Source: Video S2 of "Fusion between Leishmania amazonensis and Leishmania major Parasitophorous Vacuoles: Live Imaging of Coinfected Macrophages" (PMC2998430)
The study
The authors infect cultured mouse (BALB/c) bone marrow-derived macrophages with two Leishmania species that live in different kinds of parasitophorous vacuole (PV): L. amazonensis in large shared PVs, L. major in small tight ones. They film the live cells to see how the two kinds of PV interact.

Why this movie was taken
Macrophages carrying non-fluorescent wild-type L. amazonensis amastigotes for 48 h were superinfected with metacyclic-enriched L. major promastigotes expressing DsRed2 (red). Lysotracker (green) marks acidic compartments, including the large L. amazonensis PV; L. amazonensis itself is unlabelled. Images are 3D reconstructions (Imaris blend filter) of spinning-disk confocal stacks, 63x oil, taken every 15 min at 34°C. Labelled sections, apparently played one after another: A, both colours; B, Lysotracker only; C, DsRed2 only; D, view rotated to see from the bottom. The clock is h:min after L. major was added; the first frame reads 04:00 and the last 09:00, and the clock probably restarts between sections. Scale bar 10 µm.

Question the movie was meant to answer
What happens over time, if anything, to the position of the red promastigote relative to the large green PV, and to the shape of that PV?

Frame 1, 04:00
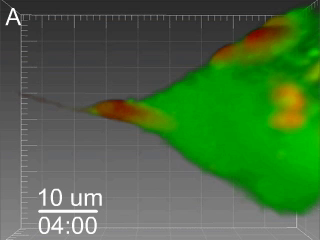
The macrophage is hosting two Leishmania species in its endolysosomal system. After phagocytosis, vacuoles normally mature by fusing with late endosomes and lysosomes and acidify through proton pumps. L. amazonensis amastigotes thrive in such a compartment, which enlarges by fusion into a shared vacuole; L. major usually keeps a membrane tight around each parasite. The experiment probes whether the newcomer stays in its own compartment or gains access to the established one, as selective membrane fusion would allow.

Four hours after L. major was added, the large PV is strongly acidic: Lysotracker, a weak base trapped at low pH, fills a compartment more than 30 µm across that continues beyond the field. Its unlabelled amastigotes cannot be located. A DsRed2-positive L. major sits at the vacuole's tapered tip, still elongated like a promastigote, with a thin process, probably its flagellum, extending at least 11 µm away from the PV to the edge of the imaged volume. The inner part of its body overlaps the Lysotracker signal, so it is touching or partly embedded in the vacuole, but a projected view cannot tell whether a membrane still separates them. The taper could mean the parasite is pulling on the PV, or simply that the vacuole fills a narrowing cell. Other L. major lie along the PV's edge and over its body, some of them looking rounder.

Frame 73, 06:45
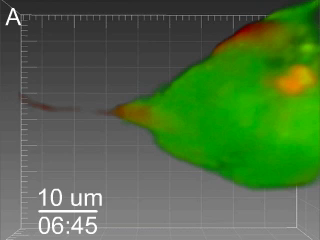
The L. major at the vacuole's tip is becoming more deeply associated with the acidic PV, as expected if the newcomer's compartment is joining it. The outer end of its body moves about 4 µm toward the PV, mostly before 05:30, and the PV's tip moves back with it, so Lysotracker keeps reaching almost to the end of the body. The inner end is veiled by Lysotracker, so this view cannot show whether the whole cell advances or the body shortens. The exposed DsRed2 shrinks and blends further with Lysotracker. Movement into a PV-derived pocket could do this, but so could tilting of the parasite or retraction of this edge of the host cell, and no moment of membrane fusion is resolved.

The flagellum-like process still points outward, changing angle, and spans about 14 µm, again to the edge of the imaged volume.

The PV changes from a wedge to a rounder sac with a short, parasite-filled beak, probably reflecting altered tension or cell shape. It stays strongly acidic, with no sign of leakage. The rounder L. major over it shift together toward its edge, so the vacuole or host cell may also be turning.

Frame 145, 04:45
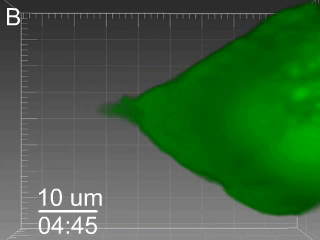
The L. major now slips almost entirely into the region of the L. amazonensis PV, body first and flagellum last. Its DsRed2 disappears from the beak in one 15 min step, between 06:45 and 07:00, while the beak itself remains. The outside process bends, shortens from about 14 µm to 9–10 µm by 07:45, and is only a stub from 08:15 to 09:00. Its outer end travels more than twice as far as the PV tip retreats, favouring entry over mere PV recoil. Shortening by differentiation would normally take much longer, though tilting remains possible. An elongated DsRed2 streak, muted by Lysotracker, appears deeper in at 07:30–08:00 and is probably this parasite.

The PV meanwhile loses its beak and pulls back about 12 µm into a blunt, rounded sac. Its largest step, about 3 µm, comes between 07:15 and 07:30, just after the body has left the tip, as if tension there were released. It stays acidic, consistent with PV fusion without lasting leakage, although no fusion pore is resolved.

The Lysotracker-only replay restarts at 04:00 and shows acidity reaching along the whole outer part of the parasite as a thin, uneven extension, which draws back about 3 µm by 04:45. This could be a PV sleeve or L. major's own acidified vacuole pressed against it.

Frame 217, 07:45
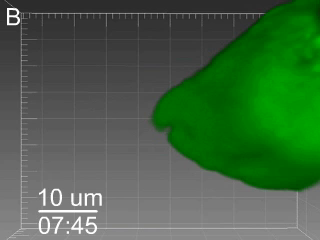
Seen by Lysotracker alone, the PV keeps an acidic compartment around the entering L. major and then draws that tip back. At 04:45 the acidity thins into a faint extension. This shortens by 05:15, and from 05:45 to 06:45 the tip holds its position while a fuller acidic beak becomes set off from the main sac by a shoulder. The beak still stands at 07:00 and 07:15, although the parasite's DsRed2 had left it by 07:00, so it is an acidic space and not just parasite overlapping the vacuole. This fits PV membrane closing around the parasite, or L. major's own acidified vacuole merging with it; without a membrane marker these cannot be separated.

The PV's retreat is uneven: of roughly 8 µm, more than half comes after 07:15, including a single step of about 3 µm by 07:30, as if the tip were released from tension once the body had gone in. Host-cell retraction could also contribute. The shoulder deepens into a cleft beside a blunt lobe, probably a fold and not a rupture, because Lysotracker remains trapped. The bright acidic spots deeper in are probably lysosomes or smaller vacuoles, but none is seen fusing.

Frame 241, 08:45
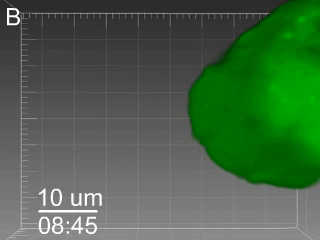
The PV is absorbing its beak back into the main sac, so the space that held L. major becomes part of one rounded acidic compartment. The tip nearly pauses between 07:45 and 08:00, withdrawing about 0.5 µm, then retreats at roughly 2 µm per 15 min, about 6 µm in all by 08:45. The lower flank barely moves, so this is mainly a local change of shape and not a shift of the whole vacuole.

In the two-colour view, the flagellum-like process was still about 6 µm long during the pause and reduced to a stub at 08:15, as the retreat resumes. That order fits a membrane held out by the parasite relaxing once it is inside, but timing at 15 min intervals cannot prove it, and host-cell retraction at that edge remains possible.

The cleft shallows by 08:00 and is reduced to a slight shoulder by 08:30, supporting a fold over a rupture. Lysotracker stays trapped throughout, so the PV keeps its low pH while remodelling. Its dimmer front is probably just a thinner part of the vacuole.

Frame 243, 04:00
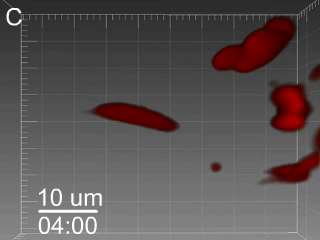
The PV has nearly finished rounding up by 09:00: its foremost edge retreats by well under 1 µm after 08:45, while the shoulder beside it smooths. This suggests tension at the tip has largely relaxed, and Lysotracker retention still argues against leakage.

The DsRed2-only replay returns to 04:00, before entry, and shows the whole L. major that will enter. Its spindle-shaped body, about 14 µm long, is intact, with a blunt inner end in the region the PV tip occupied and a tapered outer end. It has kept promastigote form four hours after being added. Only 1–2 µm of faint process projects from it here. The two-colour view at the same clock time shows DsRed2 in a much longer thread, so the rest probably falls below this view's display threshold, as expected for a flagellum far thinner than the body.

The other L. major range from abutting rounded bodies to slender, tailed forms, from orientation, crowding or early differentiation. Without Lysotracker, DsRed2 cannot say which compartment they occupy.

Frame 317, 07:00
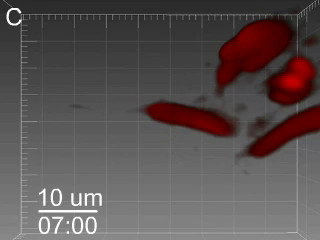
The entering L. major moves into the PV region as a whole cell, without rounding up. Its body stays about 13–16 µm long while both ends travel about 9 µm inward: roughly 2–3 µm by 05:00, little more until 06:45, then about 5 µm in the single step to 07:00, soon after the body bends. Rounding or tilting is therefore an unlikely cause, and the slow phase gives way to an abrupt one.

Faint DsRed2 segments lie in line with the trailing end, reaching about 12 µm beyond it at 07:00, supporting a flagellum. Promastigotes usually swim flagellum-first, pulled by tip-to-base waves (PMC5110981), so this aflagellate-end-first advance suggests pulling by PV or host membranes. Posterior-first uptake by macrophages has been reported, though accounts differ (PMC12233823). Reversed beating is possible, but in L. donovani it turns the cell more than it moves it (PMC5110981).

Deeper in, a slender L. major repeatedly appears in new orientations, with looped, smeared traces probably left by motion during the stack. If it is one parasite, it is motile and has room to turn, as a spacious PV would allow, but DsRed2 alone cannot place it there.

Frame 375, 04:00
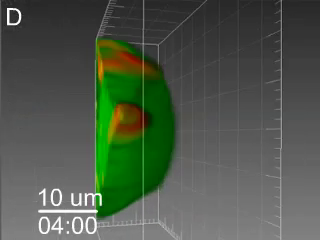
L. major completes the entry of its body in a burst: between 07:00 and 07:15 the body bends and its trailing end advances about 8 µm, the largest step so far, following one of about 5 µm in the 15 min before. The PV tip does not retreat during this step, so vacuole recoil cannot explain the jump; sudden release from a constriction, host traction or the parasite's own motility could.

The outer tip of the flagellum-like thread moves little during the jump, so the thread spans about 20 µm at 07:15, then is drawn in, its tip about 8 µm further inward by 07:45 and no longer distinguishable by 08:15. That order fits a flagellum reeled in last. The parasite's body then changes orientation, and looped traces multiply beside it, probably moving L. major blurred during the stack.

Back at 04:00, the two-colour view turned toward the tip shows some Lysotracker over the parasite's outer end as well as flanking it, with most of the end still DsRed2-rich. An acidic sleeve may have partly enclosed it before the plunge, though blending cannot locate the membrane. The process is visible again early in the turn, so its near-absence from DsRed2 alone was a threshold effect.

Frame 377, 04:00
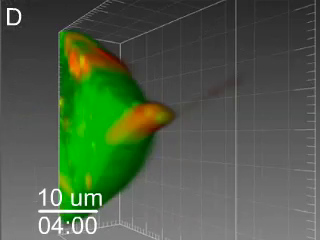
No biological time passes here: the clock stays at 04:00 while the view turns toward the PV's underside, so this shows how L. major and the PV fit together before entry. The parasite lies along the PV's lower face. Its inner body blends with Lysotracker there, while its outer end projects past the vacuole's curved flank, by about 4–5 µm in this still foreshortened view. It is therefore partly embedded in, or pressed into, the acidic compartment. That lower face looks flat, either because the PV rests against the cell's base or because the imaged stack ends there, so whether membrane closes beneath the parasite is unknown.

The Lysotracker at the outer end is a small patch bordered by DsRed2, so a complete acidic sleeve is not shown. A local pocket of PV, a docked host lysosome or an acidic organelle in the parasite could explain it.

The thread runs about 13 µm outward from that end, supporting a trailing flagellum. Other L. major lie along the PV's margin, so contact alone does not show entry.

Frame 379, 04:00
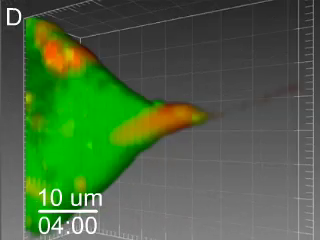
The view is still turning at 04:00, so no biological time passes, but the underside now shows the PV tapering onto the L. major before entry. Both flanks curve inward and meet the parasite's body partway along, as though the vacuole were tented around it. Tension from the parasite could do this, but so could a narrow host-cell extension.

Seen closer to side-on, the body is about 16 µm long and 8–9 µm of it projects beyond the converging flanks. The inner half blends with Lysotracker, while DsRed2 dominates farther out. L. major is therefore partly associated with the acidic space, and the small Lysotracker patch at its outer end still does not show a complete sleeve.

The thread continues from that end for roughly 15 µm, supporting a trailing flagellum. The L. major at the PV margin look rounder from below; their earlier streak was probably depth along the flank.

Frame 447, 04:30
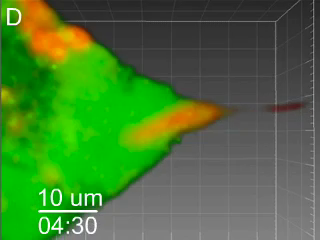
Between 04:00 and 04:30, seen from below, L. major begins to move inward as the PV fills out around it. Once the view has settled, the parasite's body keeps its length of about 17 µm while both ends shift roughly 1–2 µm into the vacuole, supporting whole-cell entry over rounding up. Both PV flanks swell outward near the parasite's inner half, by about 2 µm on one side and 2–3 µm on the other, and lose much of their concavity. The acidic compartment therefore broadens around L. major instead of being drawn out by it. Membrane added by fusion could supply this, but fluid shifting within the vacuole or the host cell changing shape is equally possible.

The small Lysotracker patch at the parasite's outer end is gone at 04:30, so it was not a stable part of an acidic sleeve and was more likely a passing lysosome or a local pocket. The flagellum-like thread swings to a new angle yet still points outward, so the body continues to lead.

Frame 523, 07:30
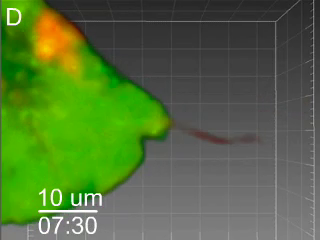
Seen from below, L. major goes from lying partly embedded at the PV's tip to being taken into it, slowly at first and then abruptly. Until 06:00 the body edges inward only about 2 µm. At 06:30 its inner half fades under Lysotracker, as if tipping deeper into the vacuole. By 07:00 the body lies several micrometres inside, at 07:15 only a short remnant shows much deeper in, and by 07:30 none is distinguishable. From above, a muted DsRed2 streak was visible inside the PV at that time. Lysotracker therefore covers the body from below and partly from above, which argues against it simply having slid beneath or over the PV.

At 07:00 a narrow acidic beak extends beyond the body, and at 07:30 the thread, still about 15 µm long, emerges from its end. This favours an acidic sleeve by this stage, with PV membrane or a fused L. major vacuole probably closing around the trailing end. The PV tip retreats about 4 µm between 07:15 and 07:30, while a cleft deepens beside a rounding lobe, as if tension on the tip were easing.

A second slender L. major reorients between 05:30 and 06:30 amid Lysotracker, supporting, though not proving, a motile parasite within the PV.

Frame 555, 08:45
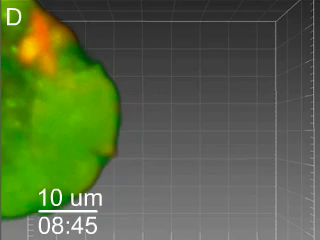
L. major's trailing flagellum is drawn in last, and the PV then folds its emptied beak back into the sac. The thread shortens from about 15 µm at 07:30 to 11 µm at 07:45 and 7 µm at 08:00, then to a stub by 08:15. Its outer end travels roughly 18 µm while the PV tip retreats only about 4 µm, so most of the loss is real entry, though tilting or fading could add to it. The thread bends and swings, and its doubled end at 08:00 probably reflects movement during the stack, suggesting a still-active flagellum.

PV retreat, nearly stalled at 08:00 with the thread still out, is fastest in this interval after 08:15, when only a stub remains, as expected if a tether were being released. However, an even larger step came before 07:30 while the thread was long, and the neighbouring L. major also shift about 3 µm inward, so the thread cannot be the only restraint and host-cell retraction or vacuole turning probably contributes. Lysotracker stays trapped throughout. The cleft persists as a small notch at 08:45, beside a faint DsRed2 remnant.

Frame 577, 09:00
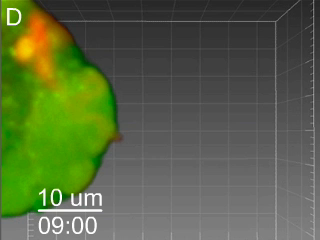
By 09:00 L. major has almost finished entering, and the PV has become a rounded, still acidic sac. Faint looped DsRed2 traces, not distinct from below at 08:45, now run through the Lysotracker-rich region and curve back to the stub at the PV's edge. They probably show the newcomer's flagellum or slender body folded beneath the membrane, though a moving parasite blurred during the stack, or one lying just under the PV, could look similar.

The stub shifts almost 3 µm along the margin and still projects about 1 µm, so it is probably a flagellar tip not yet drawn in.

The PV front retreats by less than 1 µm, its upper corner rounds off and the cleft opens into a shallow dip, as expected when membrane tension evens out. The neighbouring L. major shift only slightly inward and remain at the margin.

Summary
The macrophage holds L. amazonensis in a large PV whose low pH traps Lysotracker. Such vacuoles are known to fuse with one another and with other phagosomes (PMC3279510), so a newcomer's vacuole could also join them. At 04:00 an elongated L. major lies partly embedded at the PV's tapered tip, with a flagellum-like thread pointing outward. It edges inward until 06:45, keeping its length, while the acidic tip draws back in step with it. It then plunges in by about 5 µm and 8 µm in two successive 15 min steps, so that by 07:30 no body is distinguishable outside. The acidic beak briefly stays behind, empty of the body. The thread follows, leaving a stub from 08:15 to 09:00. The PV tip then retreats about 11 µm in two bouts, at 07:15–07:45 and after 08:00, with a cleft beside it at 07:45, and by 09:00 the PV is a blunt, rounded sac. Lysotracker stays trapped, so there is no sign of lasting leakage. All four sections replay one event, and fusion itself is inferred.

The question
Over five hours, the L. major promastigote moves from the PV's tip into the PV region, body first and thread last, while the PV changes from a wedge to a rounded sac without its beak. The movie answers the position and shape question clearly: compare 04:00 with 07:45 and 09:00, and the underside view at 04:30 with 09:00. Lysotracker hides the body from below and mutes it from above, arguing against the parasite merely sliding under or over the vacuole. Whether it shares the PV's lumen is only partly answered. Entry by vacuole fusion is the likeliest reading, but no membrane or pore is visible. A tight vacuole pushed into the PV could look similar, as could late uptake with the thread still outside the host cell, because the plasma membrane is unlabelled.

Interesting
First, L. major enters opposite to its usual flagellum-first swimming, in a burst of about 13 µm between 06:45 and 07:15. Posterior-first uptake by macrophages has been reported, though accounts differ (PMC12233823), so host membranes might pull it; reversed beating is the alternative. I am fairly sure of the orientation, unsure of the cause. Faster imaging with a flagellar marker, immotile mutants and actin or microtubule inhibitors would test this.

Second, most of the PV's retreat follows body entry, as if a tether had been released. Its largest step, 3–4 µm by 07:30, comes while the thread is still long, so the body is a better candidate tether than the flagellum. Confidence is moderate, since host-cell retraction could contribute. A PV-membrane marker such as LAMP1-GFP with a plasma-membrane label would separate these, and would show any fusion pore.

Third, neighbouring L. major stay at the PV margin, while a slender one deeper in seems to reorient. In the companion movie of L. major amastigotes, the sampled frames likewise show parasites at the margin of rounded PVs over hours. Entry may depend on parasite stage or vacuole maturity, and parasites inside may stay motile. Confidence is low. Stage-specific reporters, a dextran-preloaded PV and tracking many parasites would test this.

